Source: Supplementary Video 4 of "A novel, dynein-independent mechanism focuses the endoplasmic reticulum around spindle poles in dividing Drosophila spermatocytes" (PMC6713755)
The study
The authors film the endoplasmic reticulum (ER) in live Drosophila spermatocytes, in whole testes dissected from third-instar larvae, through the first meiotic division. They test whether motor proteins such as dynein, which moves toward microtubule minus-ends, influence where the ER sits.

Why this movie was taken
It shows a spermatocyte expressing RNAi against dynein heavy chain (Dhc64C), driven by bam-GAL4:VP16; a separate movie shows the control. Left panel, grey: Ana1-tdTomato (centrosomes) and H2A-RFP (histone; nuclei and chromosomes) together. Middle panel, grey: GFP-PDI (ER). Right panel: merge, Ana1 and H2A red, GFP-PDI green. Only one centrosome is visible in the focal plane shown. Neighbouring cells are also in view. Confocal imaging, one frame per minute; the printed clock runs from -54 to 14 min relative to nuclear envelope breakdown (NEB), defined as when diffuse nuclear H2A-RFP signal dissipates. Scale bar 5 µm.

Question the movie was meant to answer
When dynein is knocked down, how is the ER distributed relative to the centrosome, and does this change over the period filmed?

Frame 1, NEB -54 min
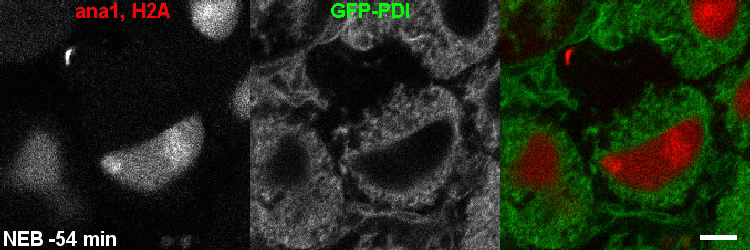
The ER of a primary spermatocyte is one continuous membrane network joined to the nuclear envelope, and it must be divided between daughter cells at meiosis I. Normally, centrosomes leave the cell cortex before division, dock near the nucleus, separate and nucleate asters, and ER collects around these poles. Dynein, walking toward microtubule minus-ends, is an obvious candidate for hauling ER there, and in other work it also tethers centrosomes to the nucleus. Knocking down Dhc64C asks whether ER can still gather at a centrosome without it.

The central cell is still in prophase or late G2: the H2A-RFP fills a nucleus that excludes the luminal marker GFP-PDI, so the envelope is intact, and brighter patches at its two ends are probably bivalent territories. The nucleus is off-centre and bent, with ER massed around it. The visible centrosome, a short Ana1 rod, lies near the cell edge, about 14 µm from the nucleus. Neither the bent nucleus nor the cortical centrosome is abnormal by itself: the study's control cells show both about half an hour before NEB. The unusual feature is the large ER-poor zone between them, because control ER extends throughout the cytoplasm up to the centrosome. In another Dhc64C-depleted cell, imaged with GFP-tubulin, a similar zone is full of dense astral microtubules, so here too an aster may occupy it, perhaps with other organelles. ER and centrosome therefore begin essentially uncoupled.

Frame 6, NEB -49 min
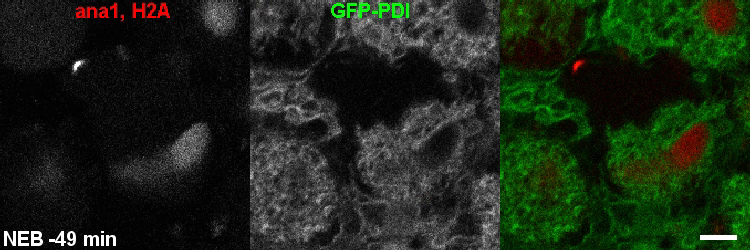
The spermatocyte stays in its pre-division state, with ER and centrosome still uncoupled. From -54 to -50 min the nucleus keeps its crescent shape and the bright H2A-RFP patches at its ends, while GFP-PDI remains excluded, so the envelope is holding. The sudden H2A-RFP fading at -49 min is not envelope breakdown: neighbouring nuclei dim in the same minute and ER network appears where nucleoplasm was, so the focal plane has probably shifted toward the nuclear edges.

That new plane is informative, because the ER remains a reticular mass on the nuclear side and the ER-poor zone next to the centrosome persists at this level too. The Ana1 rod tilts slightly but stays at the cell edge, with no net approach to the nucleus and no ER gathering around it. It is early for docking even in control cells, so the lack of approach says little about dynein yet. The lack of an aster is an unlikely reason for the missing ER: in another Dhc64C-depleted cell with tubulin labelled, large cortical asters already stand at -42 min while the ER is held back toward the nucleus.

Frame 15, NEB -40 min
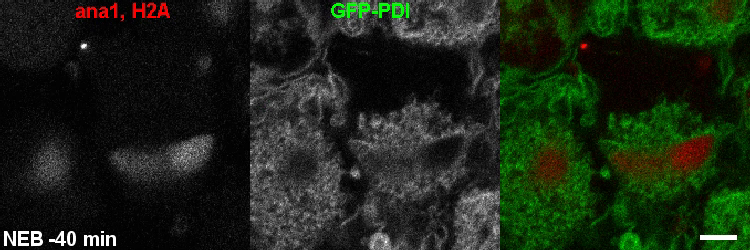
The dynein-depleted spermatocyte is still in prophase with an intact envelope, and its ER stays with the nucleus. H2A-RFP returns along the whole length of the bent nucleus while GFP-PDI still outlines and avoids it; a neighbouring nucleus comes into view over the same minutes, which supports a focal shift at -49 rather than any loss of histone.

The centrosome shows no approach to the nucleus. The Ana1 rod shortens to a dot by about -44 min and shifts only a couple of micrometres along the cell margin, partly shared with tissue drift. The centrioles have probably tilted end-on or partly left the plane; a dot alone does not show disassembly.

The ER mass develops a more scalloped edge toward the ER-poor zone but does not cross it. The curved membranes rearranging beside the centrosome look like sheets at the border with neighbouring or cyst cells, so I would not read them as ER recruitment. Whether this ER will respond to the centrosome later in prophase remains open.

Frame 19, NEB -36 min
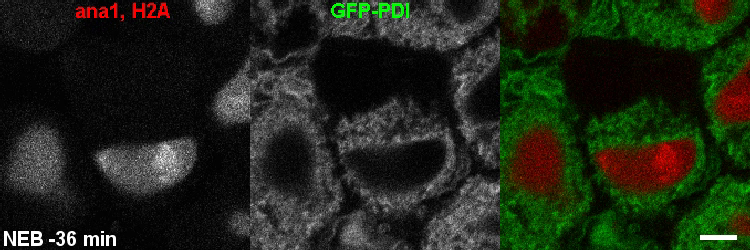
The spermatocyte remains in prophase with its ER held around the nucleus. H2A-RFP fills a nucleus that changes from a shallow crescent to a fuller half-moon, with sharper exclusion of GFP-PDI, so the envelope is intact. The neighbouring nucleus also widens and another enters view, so most of this apparent growth comes from a plane cutting deeper through the cells, not from nuclear swelling. The brighter H2A-RFP patch is probably a bivalent territory.

This section makes the polarity clearer: a reticular ER cap covers the flat nuclear face, thinner ER wraps the opposite side, and the ER-poor zone beyond the cap persists. Its persistence through several planes argues for a large volume that excludes ER, perhaps one dominated by astral microtubules, as the tubulin-labelled Dhc64C-depleted cell suggests, though its contents are unlabelled here.

The Ana1 dot fades sharply by -39 min and is lost by -37 min, most likely because the centrosome left the plane. ER–centrosome contact therefore cannot be judged at -36 min, but no ER has advanced toward the centrosome's last position.

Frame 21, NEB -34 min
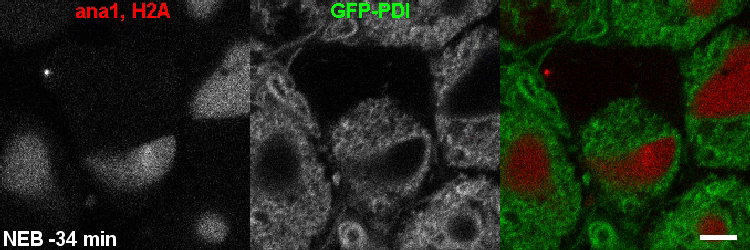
The centrosome is intact and still stranded at the cell margin, so centrosome and ER remain uncoupled about half an hour before NEB. Ana1 is absent at -35 min and returns as a compact dot at -34 min, at the corner of the ER-poor zone. This supports the earlier reading that the centrosome had left the focal plane rather than come apart. It lies roughly 10 µm from the nearest edge of the perinuclear ER and has no GFP-PDI focus around it.

The nucleus has not begun to break down: H2A-RFP stays sharply bounded at one end, where GFP-PDI is still excluded. At the other end, histone signal thins while ER signal overlaps it, as expected if the plane grazes a sloping envelope; a neighbouring nucleus broadens as the cells drift.

The ER cap looks rounder but does not extend toward the centrosome. The looped membranes near the dot appear to belong to the adjacent cell, and the thin curved line beside it probably marks the cell border, so neither indicates ER recruitment.

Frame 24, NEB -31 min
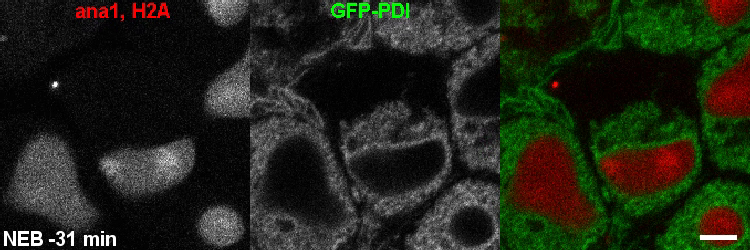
The spermatocyte is still in prophase with a closed envelope. By -31 min GFP-PDI traces a continuous rim around a sharply bounded nucleus, so the thinning of histone signal at one end at -34 min was a grazing section, not early breakdown. H2A-RFP again shows a brighter patch near each end, which favours distinct bivalent territories, although condensation cannot be judged. An adjacent nucleus widens abruptly in the same minute, so the fuller nuclear profile mostly reflects a new focal level.

The Ana1 dot moves, but the nucleus shifts by nearly the same amount and direction, first one way and then back. This is mostly tissue drift, not transport, and the centrosome stays more than 10 µm from the envelope. The ER cap looks shallower and its lobed edge still stops short of the ER-poor zone. Stacked ER sheets near the dot lie in the neighbouring cell. The centrosome thus shows no sign of gathering its own cell's ER. An aster is probably already present, since another Dhc64C-depleted cell has large ones at this stage without ER in them, so the ER itself may not yet be competent to move onto it.

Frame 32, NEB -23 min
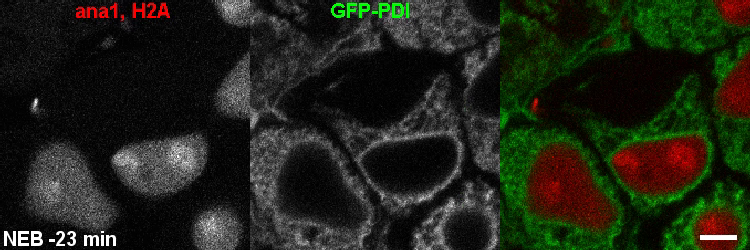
The dynein-depleted spermatocyte is remodelling its ER while still in prophase, but the bulk of that ER has not moved to the centrosome. From about -26 min the lobed cap thins into an open mesh with a tapering arm along the cell side away from the centrosome. A focal shift contributes, since a neighbouring nucleus shrinks and then widens, but the arm persists through this, so some reshaping is probably real. In another Dhc64C-depleted cell, ER sends one such tongue toward each of its two cortical centrosomes at about this time, so this arm may point to the second, unseen centrosome. A continuous GFP-PDI rim shows that the envelope is intact, and two clearer H2A-RFP patches suggest bivalents, perhaps condensing.

The Ana1 dot becomes bent at -24 and a rod at -23, consistent with a paired or tilted set of centrioles. The centrosome stays about 12 µm from the nucleus, again showing no docking, but it has begun to swing around it, by about 15° since -31 min. The bivalent patches keep their orientation, so the nucleus is not turning with it; the centrosome is probably sliding along the cortex, with cell rearrangement contributing. Thin ER strands now meet near it, and another lies within the ER-poor zone. They could be early ER contact by a dynein-independent route, or just cortical membranes at the cell border; without a distinct focus, I would not yet call it recruitment.

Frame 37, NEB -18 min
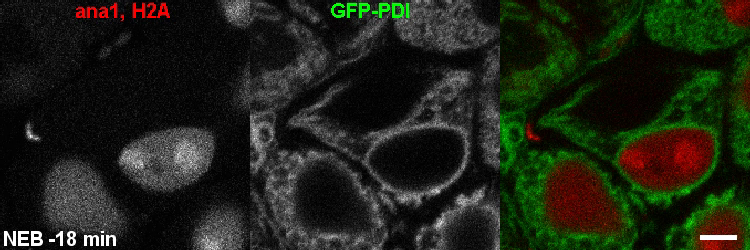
The ER is now reaching the stranded centrosome, although the centrosome has not moved to the nucleus. From -22 min the perinuclear GFP-PDI network lengthens along one side of the ER-poor zone, while the strand on the other side thickens. By -18 min they converge in a wedge whose tip lies beside Ana1, the ER front having crossed most of a gap of about 7 µm in only four minutes. A neighbouring nucleus leaves the plane, so refocusing contributes, but the progressive convergence on this site favours real remodelling. It now makes the strands at -23 look more like early ER contact than mere cortical membrane. The arm on the opposite side of the cell brightens over the same minutes.

Ana1 resolves into an L, as expected for the long, paired centrioles of spermatocytes, still about 12 µm from the nucleus. It swings roughly another 15° around the nucleus, while a neighbour shifts the same way by almost as much, so cell rearrangement explains part of this. The membranes probably enter an aster that is already there, as they do in a tubulin-labelled Dhc64C-depleted cell at about -22 min, through microtubule attachment or a motor other than dynein; residual dynein is also possible. Such a sudden entry into a standing aster would fit a switch in the ER or the cell cycle rather than the birth of the aster. Most ER remains perinuclear. The nucleus rounds up, but its continuous ER rim and retained H2A-RFP show that NEB has not begun.

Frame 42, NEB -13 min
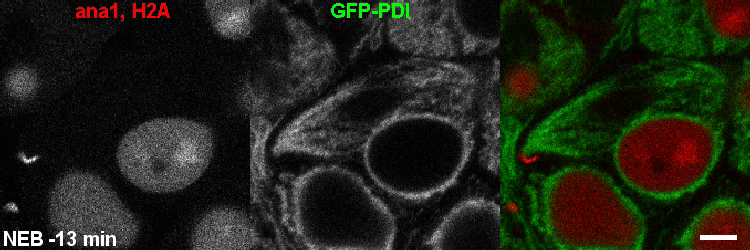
The spermatocyte's ER is now organising around the stranded centrosome, so dynein depletion has left the centrosome misplaced without abolishing its ability to gather ER. From -18 to -14 min the GFP-PDI wedge brightens by about 40% at its tip beside Ana1 and resolves into streaks fanning back toward the nucleus and along the cortex. This radial pattern suggests membranes aligned on an aster, though microtubules are unlabelled. In other work, spermatocyte ER lies along astral microtubules, and poles that lack centrosomes fail to recruit it (PMC4554919). The pattern strengthens the case for genuine recruitment, by another motor, by ER attachment to microtubules, or by residual dynein.

The broader fan and smaller ER-poor zone at -13 min appear in one step as a neighbouring nucleus enters the plane, so a focal shift accounts for much of that last change.

The Ana1 pair opens from an L to a shallow V, probably by tilting, and stays about 12 µm from the nucleus while continuing to swing around it. In the study's control cell the centrosome is only about 4 µm from the nucleus by this stage. The nucleus rounds further, but its continuous ER rim and retained H2A-RFP show an intact envelope. ER gathering therefore precedes NEB, as it does in that control.

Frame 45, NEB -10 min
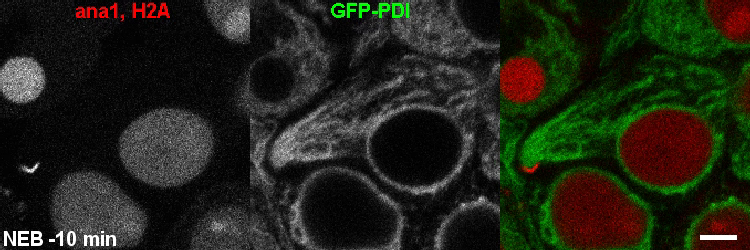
The dynein-depleted spermatocyte keeps packing ER against its stranded centrosome, and a discrete ER cap now sits there. Between -13 and -11 min the GFP-PDI at the wedge tip turns from separate streaks into a dense, rounded mass cradled by the Ana1 V, with strands still converging on it from the cell margin and the nuclear side. Because this builds up minute by minute, it supports real accumulation. The further filling of the ER-poor zone at -10 min is less certain, since a neighbouring nucleus widens as the plane shifts.

The cap lies on the cytoplasmic side of the centrosome, as expected if an aster pressed against the cortex can collect membrane only from the cell interior. Without dynein, a different motor or ER–microtubule attachment probably does this, though residual dynein remains possible.

The centrosome stays about 12 µm from the nucleus, so ER gathering does not need docking. The nucleus is rounder, with its rim closed and H2A-RFP retained; the loss of its brighter patch at -10 min probably reflects the new plane.

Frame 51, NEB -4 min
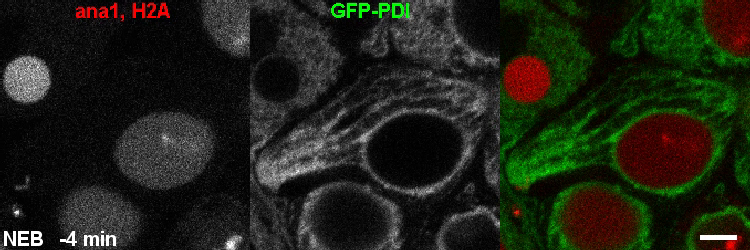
The spermatocyte's ER is being drawn out into long, aligned membranes that run from the stranded centrosome past the nucleus, so ER organisation now spans much of the cell. GFP-PDI stays concentrated in a rounded cap at the Ana1 L, while the strands behind it straighten and sweep along the nuclear side toward the far end of the cell. This is probably ER, perhaps as stacked sheets, following astral microtubules, though these are unlabelled. The cap's brightness is otherwise nearly steady from -10 min, so recruitment at this pole appears to pause.

The cap pales and Ana1 is nearly lost at -5 min, then both partly return, so this dip is a focal shift, not release of ER. The Ana1 dot beyond the cap was already there from -16 to -11 min; it lies outside this cell's ER and probably belongs to a neighbour, so I would not call it centrosome separation.

A brighter H2A-RFP streak at -5 and focus at -4 min probably mark condensing bivalents coming into view. Diffuse histone has only just begun to fall and the ER rim is closed: NEB has not occurred, and the centrosome is still undocked.

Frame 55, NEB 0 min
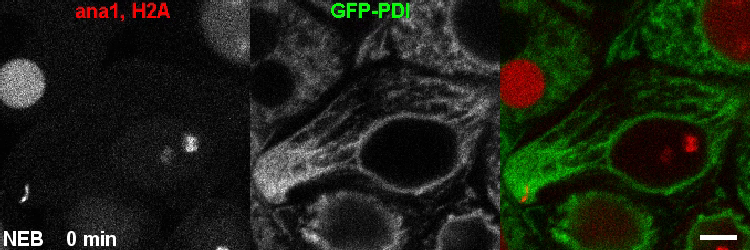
The spermatocyte's nucleus loses its barrier, but its membranes stay in place. Diffuse H2A-RFP falls steeply from -4 min, has lost more than half its signal by -2 and is almost gone by 0, the movie's NEB, while a compact two-lobed bivalent and a fainter mass stand out. Free histone has probably leaked into the cytoplasm, with refocusing explaining part of the bivalents' brightening. One neighbouring nucleus stays bright throughout, so bleaching is not the cause. GFP-PDI still forms a continuous rim and stays out of the interior, which fits the semi-closed division known in these cells: permeability rises, but ER does not invade the spindle region.

The ER cap at the stranded centrosome becomes denser, by about a quarter, and broader as strands farther away thin, suggesting continued gathering through NEB. Ana1 sharpens into a rod at the cap's edge, probably by coming into focus, still about 12 µm from the nucleus. The envelope tapers toward the cap where ER strands join it, perhaps under tension from astral microtubules. Dynein depletion thus still has not prevented ER–centrosome association.

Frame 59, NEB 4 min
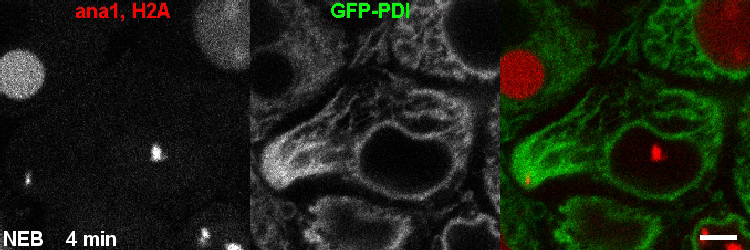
The spermatocyte holds its ER at the stranded centrosome after NEB, so the association survives entry into division despite dynein depletion. The GFP-PDI cap stays dense beside Ana1, with strands still fanning from it toward the nucleus. Ana1 shortens from a rod to a dot, probably by tilting or leaving the plane, and remains roughly 11–12 µm from the envelope.

The permeable nucleus is shrinking and losing its smooth outline. After staying near 100 µm² up to NEB, its section falls to about 85 µm² by 4 min, although the ER rim stays continuous. From 2 to 4 min the envelope buckles inward on the side facing the ER strands, while membranes there thicken into curved arcs that merge at the cell's far end. The neighbour below, which loses its diffuse H2A-RFP two or three minutes after this cell, crumples its envelope too. Deflation and softening after NEB could therefore explain much of the buckling; microtubules from the visible or an unseen aster might also push it in, and envelopes beside asters are notched in the control movies as well.

One bivalent fades as another brightens, then a single compact mass dominates. The bivalents are probably moving through the focal plane; alignment cannot be inferred.

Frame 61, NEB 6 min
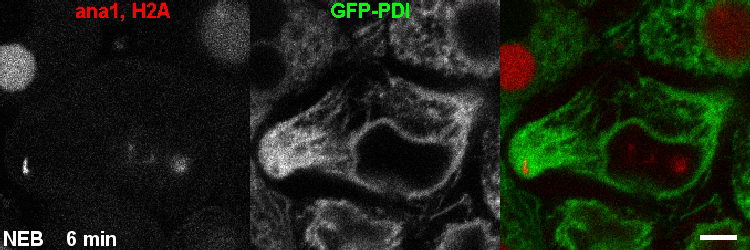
The spermatocyte keeps its ER packed at the stranded centrosome as division proceeds. From 4 to 5 min the cap hardly changes in brightness, as it has since NEB, so the gathering there has levelled off. At 6 min the cap becomes a broader, brighter wedge reaching toward the nucleus, but this comes in one step with a focal shift, since neighbouring nuclei shrink or dim, so it is not clear evidence of new recruitment. Ana1 lengthens from a dot into a bent rod inside the cap's edge, so the shortening at 4 min was a tilted or partly out-of-plane centriole pair. The centrosome remains 10–11 µm from the envelope.

ER also looks concentrated at the cell's far corner in this plane. An unseen second pole might gather it, but no Ana1 appears there, and the new plane could explain the sudden increase.

The envelope keeps its indentation and continuous ER rim, so the dent at 4 min was not a passing fluctuation, and the nucleus is still getting smaller. The compact bivalent gives way to several faint H2A-RFP signals as the plane changes, so I would not read this as segregation.

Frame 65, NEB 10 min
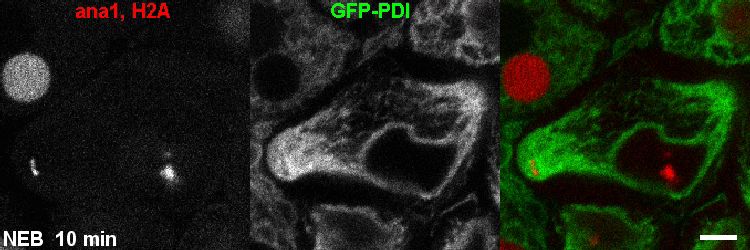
The spermatocyte is now gathering ER at two opposite sites, which suggests that a second spindle pole lies out of view. From 6 to 10 min the GFP-PDI at the cell's far corner builds into a dense cap with strands converging on it, where a thin ER arm had already reached by about -25 min. It persists and keeps brightening while the bivalents and neighbouring nuclei change focus, so the plane shift I offered at 6 min no longer seems a sufficient explanation. No Ana1 appears there, so the second centrosome remains an inference, though in another Dhc64C-depleted cell, with tubulin labelled, opposite ER caps each sit on an aster.

The visible centrosome keeps its own dense cap, and ER fills the gaps between the strands behind it. It stays about 11 µm from the envelope; its small shift follows the drift of the cell. Bipolar ER gathering thus seems possible despite dynein depletion, probably through asters and another motor or microtubule attachment.

The envelope dent sharpens by 10 min and the nuclear section falls to about 65 µm², yet its ER rim still excludes PDI from the interior. Two or three compact H2A-RFP masses appear at 7–8 min, then mainly one: bivalents are moving through the plane, with no evidence of alignment or segregation.

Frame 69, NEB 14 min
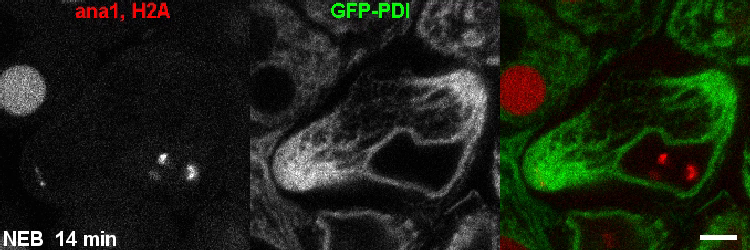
The spermatocyte ends the movie with its ER held in two opposite caps, one at the stranded centrosome, so dynein knockdown has not stopped ER from gathering there. From 10 to 14 min GFP-PDI stays dense around Ana1, with strands fanning inward, and the opposite cap broadens and rounds. Its persistence supports a hidden second pole, though no Ana1 confirms it. Ana1 remains a thin rod through 13 min and weakens at 14 min while its cap stays, probably by leaving the plane; it is still about 11 µm from the envelope.

Over the whole movie, ER shifted from mainly perinuclear to strongly centrosome-associated, starting before NEB. Aster microtubules with another motor or direct attachment could do this, but residual dynein cannot be excluded.

The ER rim stays continuous and indented. A second compact H2A-RFP mass appears from 11 min and a faint third by 14 min, so bivalents look scattered, off the line between the caps. This is not yet a sign of failure. The study's control cell also shows separate bivalents at 13 min, and in other work anaphase starts 32–47 min after NEB, with unchanged timing when asters stay at the cortex; a spindle can then assemble near the nuclear envelope without them, starting only 9–13 min after NEB (PMC317275). The movie stops too early to show whether the distant poles disturb the spindle.

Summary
In this dynein-depleted spermatocyte, the ER is a continuous network that includes the nuclear envelope. At -54 to about -31 min it lies mainly around a bent nucleus, while the centrosome sits at the cell margin beyond an ER-poor zone. The centrosome never docks: it stays roughly 11–15 µm from the nucleus but swings some 60–70° around it between about -34 and 0 min. The bivalent patches do not turn with it through -14 min, so it probably slides along the cortex, helped by rearrangement of neighbouring cells. From about -26 min the ER opens out, and between -22 and -18 min its front crosses to Ana1. Signal there roughly doubles by -15 min, and a dense cap forms from -11 min. Diffuse H2A-RFP falls from -4 min and is nearly gone at 0, yet a continuous ER rim still excludes GFP-PDI. Afterwards the nucleus shrinks in section from about 100 to 65 µm² and its envelope buckles. A second ER cap, at a corner that an ER arm reached by about -25 min, becomes dense from 6 min. Astral microtubules probably organise this ER through attachment or another motor; ER follows astral microtubules in other spermatocytes (PMC4554919). Residual dynein is possible. Bivalents are unaligned in this plane at 14 min, well before anaphase is expected.

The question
With dynein knocked down, ER still concentrates at the visible centrosome, and its distribution changes. At -54 and -34 min it is mostly perinuclear, with no focus at Ana1. It moves there rather suddenly at -22 to -15 min, before NEB, and remains densely capped at 0 and 14 min. The centrosome is misplaced, so ER gathering needs no nuclear docking.

The control movie sharpens this. Its centrosome moves from about 8 to 3 µm from the nucleus between -30 and -9 min, and ER accumulates around it over a similar period before NEB. Control ER, however, is spread through the cytoplasm from the start, without the ER-free zone. In these two cells, then, knockdown alters where the centrosome and early ER lie more than when ER gathers at the centrosome. The movie answers clearly for this cell and pole from about -18 min onward. Exact onset is less certain because of focal shifts, and without knockdown levels it cannot show whether dynein is dispensable or merely reduced.

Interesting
The ER cap opposite Ana1 could mark a hidden second pole or ER gathering without a centrosome. I favour a hidden pole, with good confidence: another Dhc64C-depleted cell, with tubulin labelled, sends ER toward both of its centrosomes and later has an aster at each of two opposite ER caps. Z-stacks with a centrosome marker would decide for this cell.

The nucleus shrinks after NEB and its envelope indents from 2–4 min on its ER-strand side. Loss of the barrier may deflate and soften it, or astral microtubules may press on it. A neighbour's envelope also crumples after its own NEB, which favours deflation, while control envelopes are notched beside asters, which favours pushing. The shrinkage begins before the plane jumps and the dent is convincing; the cause is a guess. Tubulin imaging, acute microtubule depolymerisation and three-dimensional volumes would test this.

The ER enters the ER-poor zone within minutes. In the tubulin-labelled knockdown cell, that zone is filled by large asters at least 20 min before ER moves in, so ER recruitment there does not simply follow the birth of an aster. A cell-cycle switch may make ER competent to bind or ride on microtubules without dynein, while earlier ER spreading toward the centrosome may need dynein. I hold this with moderate confidence, since it rests on another cell and the zone could also hold organelles. ER, tubulin and organelle markers in the same cell, with cell-cycle kinase inhibition, would test it.

